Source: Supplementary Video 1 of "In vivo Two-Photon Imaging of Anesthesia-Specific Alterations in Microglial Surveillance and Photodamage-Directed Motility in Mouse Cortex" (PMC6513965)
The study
The authors use two-photon microscopy through a glass cranial window to film microglia in the cortex of living adult mice. They compare awake, isoflurane and ketamine conditions, 1-2 days or about 4 months after window surgery, before and after laser ablation of a single microglial cell.

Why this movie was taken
It is the representative example of microglia in the resting (surveilling) state, before any laser ablation. Mice are CX3CR1-GFP heterozygotes, with GFP labelling microglia (shown as white on black). One small single-panel field. In the study, each time point is a stack of 6 planes 2 µm apart, about 100-150 µm below the pia, aligned and projected; stacks were taken every 20 s for 33 min, and every 10 frames were averaged for analysis. This file has 10 frames, so it may show those averages (about 200 s each), but this is not stated. No clock or scale bar is visible; whether the mouse was awake or anaesthetised, and the window age, are not given.

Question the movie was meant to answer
What, if anything, do the cell body and processes of microglia do over time without a deliberate laser injury?

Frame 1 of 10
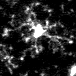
A microglial cell, the cortex's resident macrophage, sits here in its ramified, surveying form. GFP made from the CX3CR1 locus fills its cytoplasm, so the signal reports cell shape rather than activation. A compact soma, too bright to show internal detail, gives rise to several primary processes that split into finer branches. Two long processes reach out on opposite sides, and several end in bright swellings, possibly bulbous tips or a process turning along the optical axis. Isolated puncta are probably stretches of branches that leave the roughly 10 µm slab, or tips belonging to neighbours. Another soma lies at the edge of the field, with largely dark neuropil between, consistent with the separate territories microglia usually keep.

In other in vivo work, such processes extend and retract over minutes through actin remodelling, sampling synapses and extracellular fluid while the soma mostly stays put. THIK-1 potassium channels support this baseline surveillance; P2Y12 receptors steer processes toward ATP or ADP from injured cells. The movie asks how much soma and processes change without deliberate injury, giving the baseline for ablation.

The arbor is not visibly polarised toward one site and the cell is not amoeboid, arguing against an overt injury response. One frame cannot show motility, and the unstated anaesthesia and window age could both affect it.

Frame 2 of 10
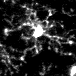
The microglial cell is remodelling its fine branches while its soma and main scaffold stay in place, as expected of surveillance. The soma holds its position, and the two long opposed processes keep their course and swollen tips. Between them, the short stub above the soma, faintly linked to isolated puncta before, now belongs to a continuous branch with a thickened end. This supports the earlier idea that some puncta were parts of poorly resolved branches. A pointed spur on the soma's flank has shortened, and a bright swelling below the soma on the other side has become a slender process. Gains and losses occur on several sides, with no shared target.

Local actin assembly and disassembly probably drive this turnover, with cytoplasm redistributing along branches. Some newly visible branches, including wisps far from the soma, may instead reflect a small depth shift or sharper averaging, so one interval cannot give a true extension rate.

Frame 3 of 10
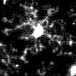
The microglial cell is reshaping its process tips while its soma and overall branching plan stay put. The thickened end of the branch above the soma has given way to a dimmer, looped spray of fine extensions, although its stalk and the small loop at its base persist. Its peak brightness falls by about a third while the total signal in that patch holds, so the same cytoplasm has probably spread out rather than left the slab. The swelling on one of the long opposed processes has also faded into a ragged, forked end, while the opposite tip and the one below the soma remain bright. Swollen endings therefore look like passing states of individual tips, each changing on its own, with no shared target.

A swelling probably holds pooled cytoplasm that spreads into thin, actin-based protrusions; in other work, bulbous tips form where processes contact active neurons, in zebrafish with raised Rac activity at the tip (PMC7982483). The right-hand process stays joined to the soma but has thinned to a faint bridge just short of its still-bright tip, which could be an early loss of its outer stretch or a slight depth change. Signal across the arbor as a whole has not fallen, which argues against a general loss of focus.

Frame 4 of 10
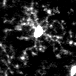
The microglial cell is still exchanging one kind of process tip for another. The looped spray above the soma has drawn together into a compact bright bulb on a thinner stalk, while the small loop at the stalk's base has faded. This ending was thick, then spread, and is now bulbous again with little change in its total signal, which supports reversible tip states. On the soma's right, the upper arm of the long process now stops short of its former outer tip: the thin bridge between them has gone, while the tip stays bright in the same place. The outer stretch has probably been lost or has left the slab; the tip was not drawn in toward the soma. The lower arm leads as a strand to a tuft that has brightened farther out. A branch already ran that way in the opening frames, so refilling or refocusing is as likely as growth.

On the opposite side, the long process has broken into a swelling and separate segments. Cytoplasm may have pooled locally, or part of the branch may have left the slab. The soma stays put, although its lower-left spur has shrunk. Opposite changes on different branches suggest local actin control rather than a cell-wide response.

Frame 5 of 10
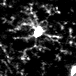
The microglial cell keeps surveying by trading tip shapes and adjusting branch reach around a fixed soma. The bulb above the soma has opened into a small star of fine arms while a neighbouring twig has gathered into a bright tip, again suggesting that actin is controlled locally at each ending. The loop at the stalk's base is clear again, so its earlier fading was not a lasting loss.

On the soma's left, the upper long process has rejoined into a slimmer, beaded branch, which weakens the idea that it had broken; its faint outer end now stops closer to the soma. The process just below it reaches farther out, by a little under half a soma width. Below the soma, the fork now shows a clear second arm, and the opposite arm ends in two bright tips. Gains and losses still have no common target, although slight refocusing could account for some of the newly continuous branches.

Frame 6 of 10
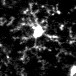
The microglial cell keeps its soma and main branches anchored while individual endings continue to change independently. Above the soma, the star of fine arms has dimmed and lost its visible link to the cell, yet the neighbouring tip remains bright and a new bright spot has appeared between them, perhaps pooled cytoplasm. The ascending process has become smoother and now shows a short side branch, a likely new protrusion. Below the soma, one of the paired bright tips has faded to a faint ring, while the opposite arm has become beaded. To the soma's right, an ending of uncertain parentage has swollen and brightened.

The upper arm of the right-hand process ends about a quarter of a soma width closer to the soma, possibly a small retraction, and its former outer tip stays separate and is fading in place. On the left, the lower process has dimmed and broken up, but a short offshoot now points down and away from it. The loop at the base of the upper stalk is also fragmented. Total signal in the processes has not fallen, so this is not a general drop in focus, though single branches may still have left the slab; local actin turnover better explains the mixed gains and losses. Nothing suggests convergence on one site.

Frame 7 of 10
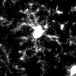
The microglial cell keeps its soma in place while shifting cytoplasm among its branches. Above the soma, the remains of the star have almost disappeared, so that branch has probably been withdrawn or has left the slab, while the neighbouring tip stays bright. On the soma's upper left, the beaded process has smoothed into an even arch joined to a tapered shoulder of the cell body, with no gain in reach. The small gap at the soma's upper edge has opened out, probably because the bases of the processes were reshaped rather than because the soma moved.

The right-hand process has become slimmer and visibly forked. Its upper arm ends about where it did, arguing against continued retraction in this interval, while its lower arm has brightened along a route already faintly visible, so filling or refocusing is as likely as growth. Beside the soma, a compact swelling has formed as a nearby bright patch faded. The side branch of the ascending process now has a bright tip. Below the soma, the side arms fade as the signal concentrates beneath the stalk.

These exchanges suggest local cytoskeletal control without a shared target. Fine strands also appear far from this cell, so a small depth shift remains plausible.

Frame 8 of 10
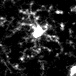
The microglial cell keeps redistributing cytoplasm and remodelling its outer arbor around a fixed soma. Below the soma, the right side arm is now a continuous, beaded branch with a bright end, where only faint signal and an isolated spot were before; its earlier fading was therefore not lasting loss. The lower arm of the right-hand process can now be followed along a curved path toward the same side, again partly on a faint existing route, so filling or refocusing competes with true growth.

On the soma's left, the arched process reaches farther out as a faint strand, a possible extension, while the process below it dims. Above the soma, one bright tip has dispersed and a compact bulb has appeared nearer the cell body, perhaps pooled cytoplasm. The soma's right spur now curves up to meet the neighbouring swelling, suggesting they belong to one process.

Such mixed changes fit locally controlled actin turnover, with no convergence on one site.

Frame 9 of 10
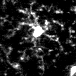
The microglial cell continues to change individual endings while its soma and main branches stay anchored. Beside the soma on the right, the swelling has lost its clear curved link to the spur, and a bright ending now lies slightly farther out; cytoplasm may have moved into an advancing tip. Farther out, a compact swelling has given way to a thin strand joining two bright spots. This resembles the earlier tip conversions, although no visible link shows which cell owns it. Beyond the lower left arm, a curved branch of equally uncertain parentage now ends in a larger, brighter bulb.

The curved lower arm of the right-hand process keeps its route and reach, so it is a persistent branch rather than a brief extension. Below the soma, the right side arm has dimmed to a faint strand and an isolated spot, while separate pieces beneath the stalk now form a long descending branch. Extension or refocusing could explain that join. Above the soma, the compact bulb has merged into the ascending trunk.

Local actin turnover probably underlies this exchange, still without convergence on one site.

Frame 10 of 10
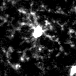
The microglial cell ends the sequence still surveying: its soma and main branch directions persist while its endings change. On the soma's right, the broad corner has narrowed into a spur that divides into a short upward arm and the right-hand process, and the bright ending nearby has spread into several lobes. Farther out, the strand between two spots has become a thin fork and a compact swelling has dispersed into a faint spray, although neither clearly belongs to this cell.

Below the soma, the left arm now joins the stalk to a pair of bright tips, while the long descending branch has broken up. Its brief continuity makes refocusing or a transient alignment of pieces likelier than lasting extension.

Across the movie, repeated tip conversions and mixed gains and losses fit local actin turnover on a persistent scaffold, but some change has lasted. Both long processes have lost the swollen outer tips they began with, and the upper arm of the right-hand one ends more than a soma width closer to the cell body, while the bright tip of the lower left arm has not moved. With no deliberate injury, the processes remain motile without converging on one site, giving the baseline for ablation. Small depth shifts still prevent reliable extension rates.

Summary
Microglia survey the cortex by remodelling fine processes around a stationary cell body. CX3CR1-driven GFP fills the cytoplasm, so it reports shape. The frames carry no clock; if each is a 10-frame average, they are about 3.3 min apart and the movie covers about 33 min.

In frame 1 the cell is ramified, with two long opposed processes ending in swellings. By frame 3 (about 7 min later) the thickened ending above the soma has spread into a looped spray, which becomes a bulb in frame 4 and a small star in frame 5. The total signal there barely changes from frame 2 to frame 5, as expected if cytoplasm is redistributed; by frame 7 the ending is nearly gone. From frame 4 (about 10 min after the start) the right-hand process no longer reaches its outer tip, which fades in place over the following frames; its upper arm finally ends more than a soma width nearer the cell body, while its curved lower arm persists. The swollen tip of the left process is gone by frame 5, leaving a fainter, slimmer outer branch. The soma keeps its place, though its margin and spurs change. Local actin turnover probably drives this, but the movie labels neither actin nor any signal controlling it.

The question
Without deliberate injury, the microglial cell body stays put while its processes keep changing. The movie answers this clearly in qualitative terms. In all ten frames the two somata keep their relative positions to within about 15% of a soma width, which image alignment alone would not guarantee. Between successive frames roughly 40-55% of the combined process area is gained or lost, depending on the brightness cut-off, with no clear trend and with gains and losses roughly balanced. The pattern also grows steadily less like earlier frames, so the changes accumulate rather than flicker around one fixed shape. No site gathers processes; in the companion ablation movie, by contrast, surrounding processes close on the injury within about 13 min.

It answers only partly how fast or how far processes move. Averaging blurs fast events, noise inflates the turnover figure, and branches leaving the roughly 10 µm slab can mimic retraction. A slow depth drift cannot be excluded. One main cell, with unknown anaesthesia and window age, cannot show what is typical or exclude a mild effect of surgery.

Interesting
First, an ending to the right of the soma is a faint fork in frame 3, a compact swelling from frame 5 to frame 8, a strand in frame 9 and a fork again in frame 10 at nearly the same site. A tip may repeatedly sample one place by switching between bulbous and filopodial forms. In other work, bulbous tips form as processes contact active neurons, and noradrenaline acting on β2 receptors suppresses them (PMC7982483). Confidence is moderate, because its parent cell is unclear and focus may contribute. Unaveraged volumes with actin and neuronal activity reporters could test this.

Second, the bright tip of the lower left arm stays within about a tenth of a soma width in all ten frames, while nearby branches change. It could mark a lasting contact with a synapse, axon or vessel. The persistence is clear, but a contact is a guess; co-labelling these structures would test it.

Third, the two arms of the right-hand process have different fates: the upper loses its outer stretch, while the curved lower arm follows a route already partly visible in frame 1. The lost tip fades where it stands rather than being pulled in, so the link may have thinned away, the outer stretch may have left the slab, or the tip may belong to a neighbour. Confidence is low; sparse membrane labelling with finer depth sampling would separate these.

